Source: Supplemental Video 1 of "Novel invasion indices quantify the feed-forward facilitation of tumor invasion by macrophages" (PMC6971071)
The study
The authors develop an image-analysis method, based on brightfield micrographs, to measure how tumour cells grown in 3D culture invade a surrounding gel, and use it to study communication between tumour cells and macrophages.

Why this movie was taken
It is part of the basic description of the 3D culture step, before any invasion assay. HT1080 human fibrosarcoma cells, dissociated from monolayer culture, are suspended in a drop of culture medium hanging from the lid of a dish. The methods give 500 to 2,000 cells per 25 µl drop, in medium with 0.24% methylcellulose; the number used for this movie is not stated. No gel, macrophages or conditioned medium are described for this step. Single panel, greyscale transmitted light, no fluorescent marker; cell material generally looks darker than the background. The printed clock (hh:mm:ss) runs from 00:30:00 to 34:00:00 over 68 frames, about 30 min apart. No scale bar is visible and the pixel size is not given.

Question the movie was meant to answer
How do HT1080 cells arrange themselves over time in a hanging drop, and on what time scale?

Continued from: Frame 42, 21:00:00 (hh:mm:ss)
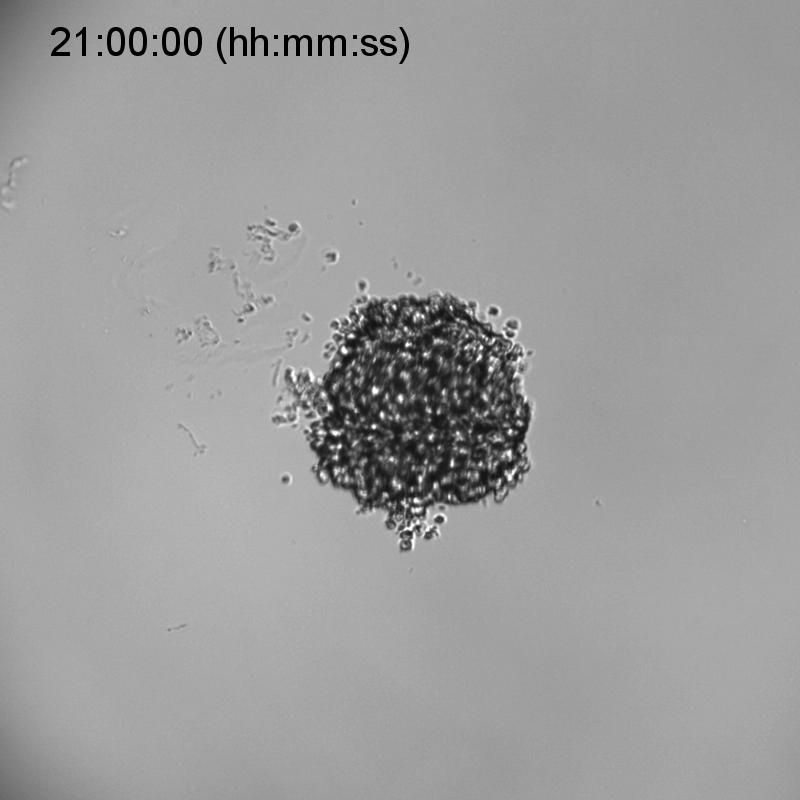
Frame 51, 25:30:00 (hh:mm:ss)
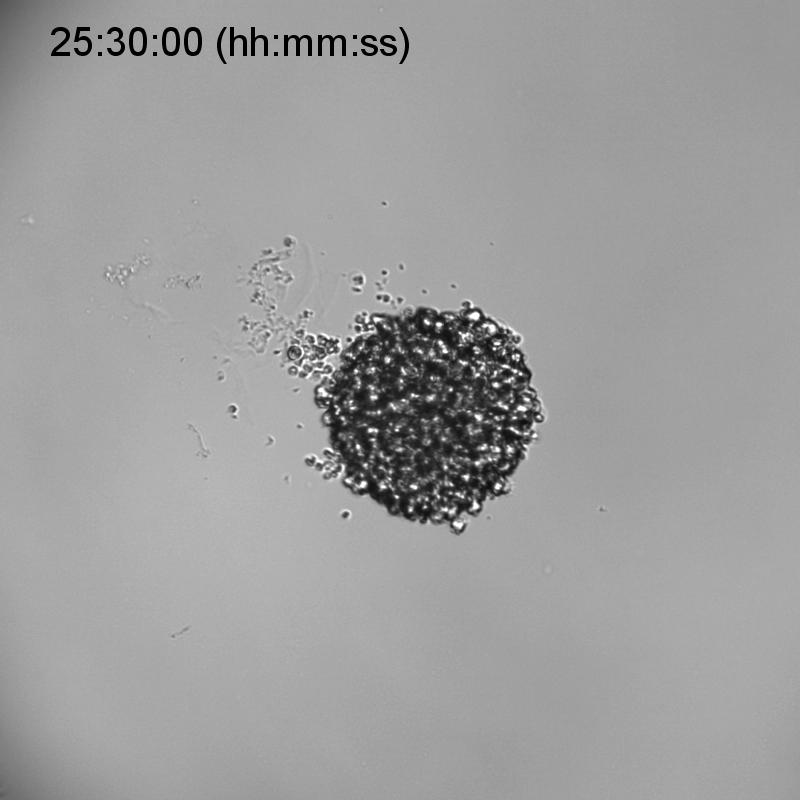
The HT1080 spheroid reaches a size plateau: the main mass shrinks a little further, by about 8% in projected area, until 22:00, and then stays about as wide while its remaining blunt corners disappear and the outline becomes nearly circular by about 25:00. Tension and adhesion probably now balance the resistance of packed cells. Division could also be offsetting slow compaction by now, but no dividing cell can be identified.

The spheroid keeps swinging as one body, not turning steadily: one way from 21:00 to 22:00, some 35 degrees the other way by 23:30, briefly back, then forward again by roughly 20 degrees between 24:30 and 25:30. Over that last hour two loose clumps move with it around the rim, while stringy debris nearby barely shifts, so they are probably tethered to the surface. The stillness of the debris also rules out a moving field of view; flow in the drop and forces within the mass remain possible drivers. The lower clump seen at 21:00 is gone from that margin by 21:30, and rotation could have hidden or carried it away, so I cannot say these bodies are permanently excluded.

Interior cells look rounded, and rim cells bulge clearly: the outline is round, but the surface remains cobbled.

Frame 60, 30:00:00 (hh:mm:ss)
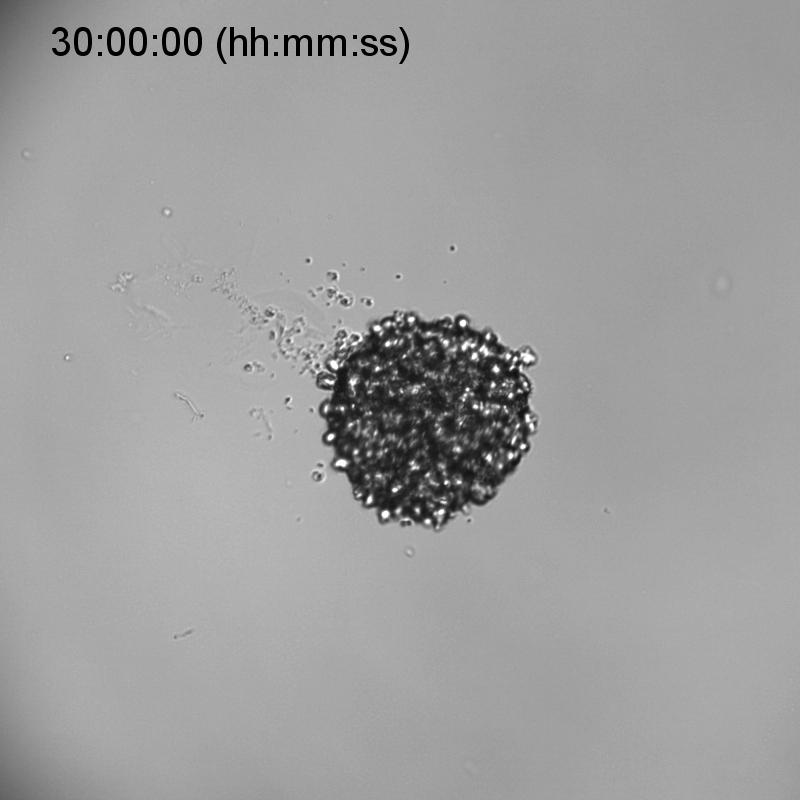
The HT1080 spheroid holds its size, perhaps a few percent smaller in area after four and a half hours, so the plateau continues. HT1080 cells double in about a day in monolayer, so by 30 hours division should be enlarging a freely growing mass. The lack of growth suggests that proliferation is slow, or offset by compaction and cell loss, though a projected outline cannot separate these.

The mass now swings the opposite way. After about 26:00 the loose clumps on one flank slide back around the rim, and between 26:30 and 28:30 a clump on the opposite flank travels in the same sense as the mass, which turns by roughly 35 degrees. The motion then reverses, and by 29:30 that clump has come part of the way back. Clumps that follow each reversal are probably tethered, but the stringy debris beside the spheroid also sags the same way after 25:30, so local flow could carry some of this motion. The flank clumps are mostly out of sight at 28:30, and small bodies are again seen on that flank, higher on the rim, by 29:00.

A shallow notch near the travelling clump at 27:30 drops out of profile, and a similar one shows on that flank at 29:30, so local smoothing cannot be claimed. Rim cells remain rounded and bulging, so global rounding has not brought flat surface contacts.

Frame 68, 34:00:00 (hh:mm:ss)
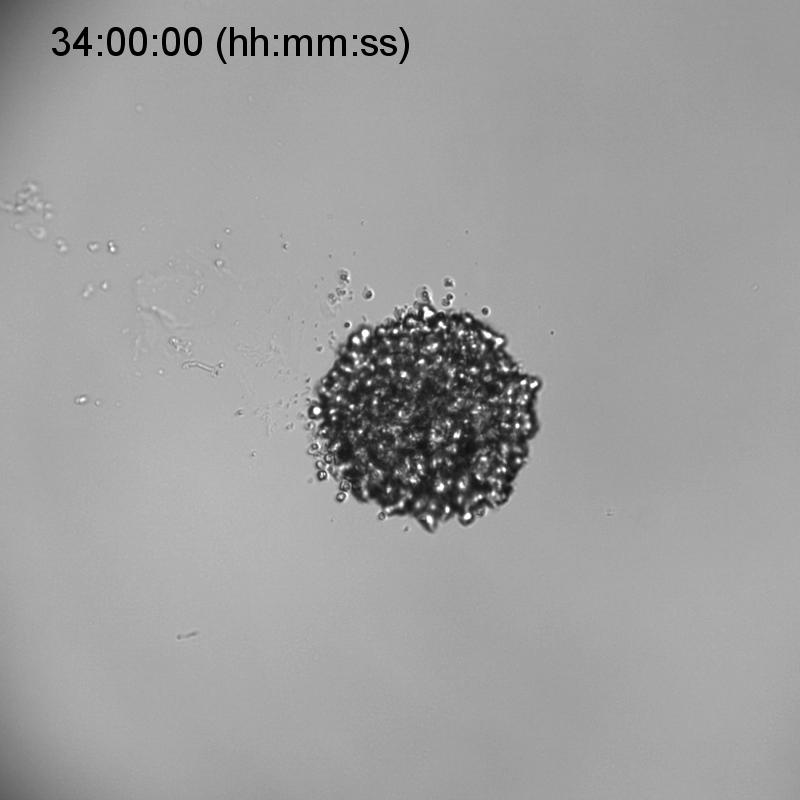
The HT1080 spheroid stays compact and nearly circular, and compaction has ended. The main mass becomes about 4% wider between 30:00 and 34:00, mostly by 31:30, and does not shrink back. Proliferation may now be just outweighing compaction and loss, but relaxation, a change of orientation or surface cells bulging outward could give so small a gain, and no division is identifiable.

The mass still swings to and fro by up to about 20 degrees in half an hour, so the changing set of cells that stand out around the rim may simply be turning into and out of profile; it need not mean that the surface is exchanging cells. A few rim cells look pointed rather than round at 34:00, perhaps protruding or stretched between neighbours; similar shapes at 33:30 are partly smeared by wobble. Small round bodies line one lower flank by 34:00; they could be newly shed cells or old debris brought there by flow. The stringy debris leaves the rim after 32:30, so it was not firmly attached.

Across the movie, then, cells gathered within about two hours, contracted through clusters and tears until about 13 hours, stopped shrinking at about 22, became round by about 25, and then held together as a stable but cobbled spheroid.

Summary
HT1080 cells in a hanging drop have no surface to spread on, so gravity gathers them at the lowest point of the liquid-air interface, where they can bind and pull on one another. About two hundred scattered cells in view at 0:30 became a loose pile of more than a thousand by 1:00, and nearly all had joined by about 2:00. From about 3:30 the pile behaved as a cohesive, lobed sheet. From then until about 15:30 its projected area fell by roughly a tenth per hour on average, in uneven steps, even while junctions between clusters tore open and closed; the last clear tear, at 12:30, came with an hour's stall. Shrinkage ended at about 22:00 and the outline was almost circular by about 25:00. The spheroid kept nearly that size to 34:00, swinging to and fro as a unit.

Projected area fell nearly fourfold between 6:00 and 21:00, and about sixfold between 2:00 and 22:00, without comparable visible cell loss, so the sheet must have thickened, packed more tightly, or both. Adhesion through cadherins or integrin-fibronectin, pulled by actomyosin, is the probable mechanism, but no molecule was marked or perturbed. In mammary cell lines, spheroid formation fails when E-cadherin is blocked or actin polymerisation is inhibited (PMC6361217).

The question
HT1080 cells arrange themselves into one compact aggregate, nearly circular in outline, in about a day. Gathering takes about two hours, contraction with tearing lasts to about 13 hours, shrinkage ends at about 22 and rounding at about 25, and a plateau follows.

The movie answers the question clearly for arrangement in projection and its time scale in this drop: compare dispersed cells at 0:30, the lobed sheet at 6:00, the torn mass at 9:00, the compact mass at 21:00 and the stable spheroid at 34:00. It answers only partly in three dimensions, because depth is not seen: two mammary lines still formed discs at 24 hours and spheres by 48 (PMC6361217). One drop of unknown cell number cannot show how timing varies, and the mechanism remains inferred.

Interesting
First, holes and clefts opened between cohesive clusters, from 4:00 to 12:30, while the whole kept shrinking. Contraction may outpace adhesion until contacts between clusters mature. The paper's companion movie of LLC1 cells shows a similar lobed, perforated sheet between 8 and 24 hours, so the behaviour is not peculiar to HT1080. I am confident of the tearing, moderately of the cause. Dexamethasone, used by others to raise cadherin and cohesion in HT1080 and fibronectin assembly in fibrosarcoma cells (cited in PMC3184095), should reduce tearing if weak adhesion is the reason; blebbistatin should reduce it if contraction is.

Second, the spheroid barely changed width from 22:00 to 34:00, with a gain of about 4% after 30:00, although HT1080 cells double in about a day in monolayer. Slow cycling, or division balanced by loss and compaction, could explain this. The LLC1 aggregate was smallest at about 34 hours and roughly doubled its projected area by 98, so the late gain here may be the start of growth, but the movie ends too soon to tell. A FUCCI reporter, a death dye and volume measured by light-sheet would separate these.

Third, the mass swung to and fro by up to about 20 degrees in half an hour, its texture and outline turning together, while debris beside it stayed still until about 25:30. The swinging is clear and shows mechanical unity; whether flow or cell forces drive it is not. Tracer beads and a fixed, cell-free control aggregate such as a gel bead would test this.

Surface cells also stayed bulging although the whole was round. Cell-cell adhesion may be weak relative to cortical tension, or surface cells may be protruding or dying; membrane and actin labels with a death dye would tell.

